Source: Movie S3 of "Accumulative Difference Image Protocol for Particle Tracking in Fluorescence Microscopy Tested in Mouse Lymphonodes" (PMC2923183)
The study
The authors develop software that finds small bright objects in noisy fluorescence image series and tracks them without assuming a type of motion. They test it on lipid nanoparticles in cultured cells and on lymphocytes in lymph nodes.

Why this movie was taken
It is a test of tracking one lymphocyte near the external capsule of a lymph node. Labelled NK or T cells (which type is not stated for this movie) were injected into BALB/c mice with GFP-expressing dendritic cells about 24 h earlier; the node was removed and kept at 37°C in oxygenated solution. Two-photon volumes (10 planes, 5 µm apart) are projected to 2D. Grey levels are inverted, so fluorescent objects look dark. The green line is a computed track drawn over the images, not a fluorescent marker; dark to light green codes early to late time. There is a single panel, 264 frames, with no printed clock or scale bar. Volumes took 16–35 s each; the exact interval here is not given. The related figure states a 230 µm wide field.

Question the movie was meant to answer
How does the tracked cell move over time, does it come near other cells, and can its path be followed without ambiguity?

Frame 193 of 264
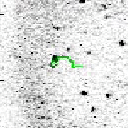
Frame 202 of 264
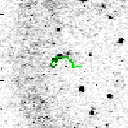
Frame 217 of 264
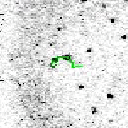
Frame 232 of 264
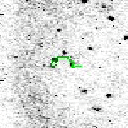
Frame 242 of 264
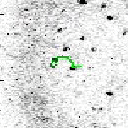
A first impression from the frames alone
The second body approaches, overlaps the tracked cell, then returns close to where it came from. At 193 the second body lies off the path. It shifts to the path by 202–203, merges with the tracked cell, and reappears off the path. By 240–242 it is within roughly 5 µm of its 193 position (upper scale). It looks larger and darker afterwards than in its small, intermittent form before the meeting. Three readings remain: a touch-and-retreat contact, a nearly stationary cell that extended and withdrew a process, or an identity swap in which the darker tracked cell turned back. The return to origin favours the first two, while the brightness order leaves the swap open. The event bears directly on whether the path is unambiguous.

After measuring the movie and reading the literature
Two lymphocytes merge; track may switch cells
In one encounter in this lymph-node movie two labelled cells merge in the flattened image for about 20 frames and then part, and the drawn track may finish on a different cell from the one it began on, an ambiguity the authors already state in the movie legend.

Two labelled lymphocytes near the node capsule come together in the projected image, appear as one mass for about 20 frames, and part. This is one event in one movie. The pixels support it. With the opaque overlay removed, a faint body moves down from (67,46) at frame 185 to (68,53) at 202 while the darker tracked cell moves right to (59,56). They form one mass from 204 to about 222-225, and two bodies are seen from 226. At 239-240 the upper one lies at (65,49), about 5 µm from where the faint body was at 193.

The word 'returns' goes further than the images. Frame 193 was a point passed in transit, and after 246 the upper body drifts left and then down instead of back along the incoming route. A stationary cell extending a process is unlikely. The upper body is larger and darker than the faint body was (13-20 dark pixels against 0-6), but the lower body ends nearly as large.

Which cell is which cannot be settled here: there are no unprojected stacks, no colour channels and no copy without the overlay. The weak lean is that the track changes cell. The faint cell was heading down and the lower body heads down; just after separation (226-231) the upper body is dark and the lower dim, matching the entry order. In random pairs of isolated tracks a margin of that size named the right cell in 78-97% of cases, and synthetic merges with the same pattern of cues were right in 70-80%. Against this, motion cues alone were near chance. The brightness cue weakens at 229-234 and is neutral from 233 on: 6 of 12 window choices favour the swap and 6 are neutral. The overlay hides 27-35% of the lower body at exit, and the faint cell was darkening on entry. A simple tracker's links lean weakly the other way. I put the swap at about 0.6 and touch-and-retreat at about 0.35. Whether the cells touched is untested, since ten planes are summed.

The authors already know this event. The Movie S3 legend reports an interaction at frames 204-226 with a cell from above and says the later trajectory may not belong to the original cell. The main text, by contrast, calls this a single isolated target; Fig 9 stops at 220 and the Fig 4 table runs on to 262. Track switching at contacts of same-coloured cells is a recognised error, and touch-and-go contacts in explanted nodes are described by the same group. What is left as new is small.

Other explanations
1. Touch and retreat, drawn track correct: about 0.35. FOR: upper body passes within about 5 µm of the frame-193 position; reversal is common (cosine < -0.5 in 26% of 135 moving windows); faint cell was darkening before the merge and both bodies are equally dark by 233-244. AGAINST: both cells must change direction, and at 226-231 their brightness order must have exchanged.
2. Nearly stationary cell extending and withdrawing a process: about 0.03. AGAINST: the second body moves as a whole for about 20 frames before the merge, and the upper body wanders to a new place afterwards.
3. Fission, fusion or a third cell replacing one: about 0.02; not testable.
Orthogonal to all: contact versus passing at different depths. Ten planes 5 µm apart are summed, so this cannot be decided.

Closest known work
Nearest: PMC2923183 (source; opened): same event and same ambiguity. Left as new: only a modest, window-dependent lean towards the swap, and the note that main text and legend disagree.
PMC6049032 (Leukocyte Tracking Database; passages read): Table 1 lists contact of two same-coloured cells as 'merged in a single object. Track interrupted or switched'; same failure, other data.
PMC5009809 (same group, NK and dendritic cells in explanted nodes; passages read): 'touch and go' contacts and an NK cell that seems to recognise a dendritic cell and go back; two cell types identified there, one channel and unknown types here.

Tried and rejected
Looked for the event without overlay in 5 other movies; outside the crop. First synthetic calibration used endpoints only and was biased to crossings (motion model 48% correct, minimum-displacement rule 8%); so the kernel ln ratios of 1.4-5.7 for the swap are not relied on. Replaced with full trajectories (first attempt crashed). Rejected 'smooth motion proves a crossing': near chance. Brightness re-tested in 12 entry/exit windows: 6 favour the swap, 6 are neutral (slightly negative). The simple tracker linked faint body to merged mass, and a separate track linked the late merged mass to the upper body, which leans, weakly, towards touch and retreat; links through a merged mass do not establish identity.

